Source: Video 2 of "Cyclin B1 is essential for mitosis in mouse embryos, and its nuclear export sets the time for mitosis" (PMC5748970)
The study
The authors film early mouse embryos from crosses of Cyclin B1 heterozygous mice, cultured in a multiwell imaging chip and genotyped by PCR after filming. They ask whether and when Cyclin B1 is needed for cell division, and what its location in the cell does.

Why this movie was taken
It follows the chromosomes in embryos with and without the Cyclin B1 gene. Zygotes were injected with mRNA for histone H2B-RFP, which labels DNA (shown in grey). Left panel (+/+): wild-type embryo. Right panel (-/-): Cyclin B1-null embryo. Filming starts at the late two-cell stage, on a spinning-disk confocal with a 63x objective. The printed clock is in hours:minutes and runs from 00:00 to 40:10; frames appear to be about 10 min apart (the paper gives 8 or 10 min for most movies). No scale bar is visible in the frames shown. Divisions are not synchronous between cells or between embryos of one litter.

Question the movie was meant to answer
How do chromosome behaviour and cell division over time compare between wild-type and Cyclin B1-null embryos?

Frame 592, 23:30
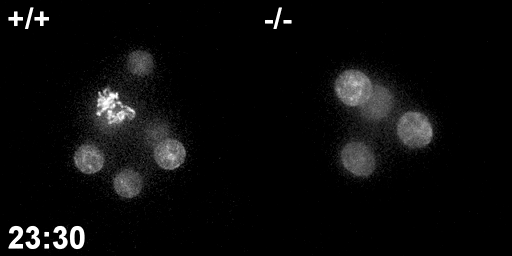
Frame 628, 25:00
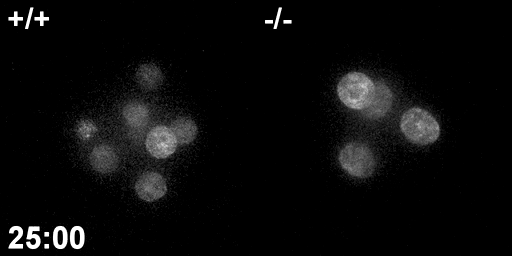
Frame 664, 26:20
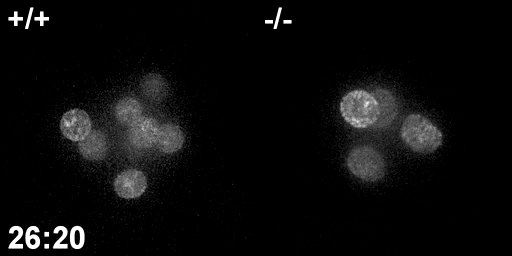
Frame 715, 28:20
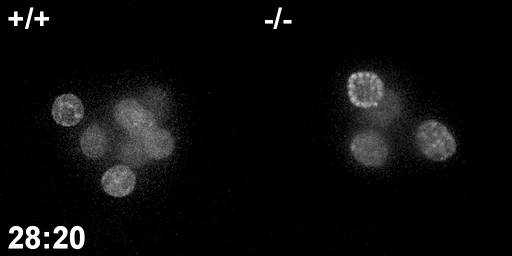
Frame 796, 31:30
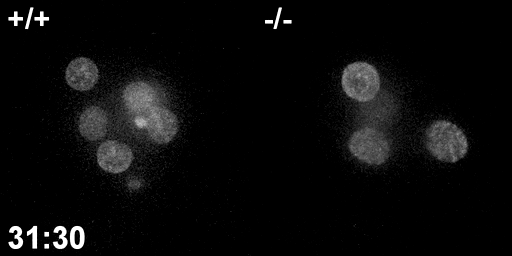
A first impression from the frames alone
A null cell starts condensing its chromosomes, stalls behind a closed nuclear outline, then decondenses without dividing. Seen: the chromatin coarsens by 26:20, forms separate clumps and short threads by 27:00-27:20, and gathers as a beaded shell at the rim by 27:40-28:20. It softens from 28:40 and is a single, round, finely mottled nucleus again by 29:50. No scattered chromosomes, plate or daughters appear. The last wild-type four-cell blastomere went from coarsening to scattered chromosomes in about 30 min. Established: Cyclin B1-Cdk1 promotes envelope breakdown and other cyclin-Cdk complexes can contribute to condensation. Inference: the cell is not simply held in G2. It begins prophase about on time, cannot make the step irreversible, and phosphatases undo it. A stress or light-damage checkpoint that returns early prophase cells to G2 is an alternative.

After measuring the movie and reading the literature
Null cell condenses chromosomes, then reverses without dividing
In one mouse embryo lacking Cyclin B1, one of the three arrested cells that could be measured condensed its chromosomes for about three hours and then largely loosened them without dividing, an event the source paper already reports and illustrates.

One of the three measurable nuclei in this single Cyclin B1-null embryo condenses its chromosomes and then largely loosens them. What cannot be tested here comes first: the movie has no envelope marker, kinase or phosphatase sensor, or z-stack, so the cause and the intact envelope are not shown by it.

The upper-left nucleus has steady texture, 0.093 with SD 0.003, until about 24:40. It reaches 0.20 at 27:00, holds until 28:00, and falls to 0.138 by 29:40. Enlarged frames show clumps, short threads, a beaded rim and then softening inside a round outline, with no scattered chromosomes. The reversal is partial at 29:50 and texture stays above baseline for hours. The embryo shifts at 25:10-25:40 and again during the reversal, when the disc signal falls by about a fifth. Edge width nevertheless stays at 2-3 pixels, so focus is not the main cause. The same measure finds a real mitotic entry in the last wild-type four-cell nucleus, which is beaded at 23:20 and scattered at 23:30. None of three wild-type four-cell nuclei, followed for 53 time points each, shows such an excursion.

The two other null nuclei become coarser later, from about 0.11 to 0.16, but do not clearly reverse. They weaken any claim that reversal is general or strictly timed.

The best reading is an abortive prophase: enough Cdk activity to begin condensation, not enough to complete entry. Okadaic acid lets the envelope break down in most null cells, which fits phosphatases opposing the step. It does not show that they reversed this event, and 80% of treated null embryos still stayed uncondensed or partly condensed. Published Cdk1 FRET traces in null embryos show no clear pulse, which counts against a strong kinase rise. Wee1 inhibition failed to drive 12 of 13 null embryos through mitosis, so a Wee1-dependent checkpoint is unlikely; other stress routes remain open.

The finding is in the source paper. It reports partial condensation and decondensation in five of six null embryos, says the envelope never broke down, suggests residual Cyclin B1 or Cyclin A2-Cdk, and marks this nucleus at 27:20 in Fig. 1C. It goes on to test phosphatases and Wee1. The nearest other paper I opened found human cells reverting from a prophase-like state when cyclin B and the Greatwall pathway's effectors were both removed. None of the five other movies opened has an untreated, H2B-labelled null embryo. What is left as new is one nucleus's time course.

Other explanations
(1) Stress or light-damage return to G2: about 0.13. For: reversal is its typical form, and nothing here measures it. Against: Wee1 inhibition did not drive 12 of 13 null embryos through mitosis; wild type imaged alongside divides. Stress routes not using Wee1 are untested.
(2) Focus, rotation or display artefact as the whole cause: about 0.03. For: embryo moves at onset and during the fall, and disc signal falls 21% in the fall. Against: edge width stays 2-3 px throughout, texture is normalised to signal, beads and threads are resolved, and the display step is about 5-6 h earlier.
(3) Other chromatin reorganisation (late S phase, heterochromatin clustering): about 0.04 for this nucleus. Against: matches wild-type prophase morphology; null cells in the PCNA experiment had finished S phase well before the equivalent age. It is less excluded for the two slowly coarsening nuclei.
(4) Kinase source, residual Cyclin B1 or rising Cyclin A2-Cdk: cannot tell. Presumed null embryos have Cyclin B1 mRNA about three orders of magnitude below wild type, mildly favouring Cyclin A2, but the null assignment there is itself inferred by the authors.

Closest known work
PMC5748970 (source; opened): same event, same cell, same time; lacks only a time course. PMC7265243 (opened), nearest other paper: human cells lacking cyclin B with ENSA/ARPP19 depleted enter a prophase-like state without envelope breakdown and revert to interphase; some cyclin B-depleted cells exit from prophase without breakdown. Same: reversal before breakdown. Differs: human cell line, acute loss, strong form needs a second depletion. PMC11962124 (opened in passages): PLK1 inhibition prolongs a prophase-like state with an intact envelope; delay, not reversal, in the passages read. PMC5007458 (abstract only): antephase damage checkpoint, related but different. What is left as new: only the time course of one nucleus.

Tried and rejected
First segmentation was seeded at wrong coordinates; discarded and replaced by disc tracking. PCNA nucleus count in V6 as an envelope test: rejected, the crop included the printed clock and label. V10: the uninjected null half has no H2B label. My first draft used constant disc signal to reject a focus change for the whole event; that holds only for the rise, so it is replaced by the edge-width test. My first draft also let the two later nuclei support the reversal; they do not.

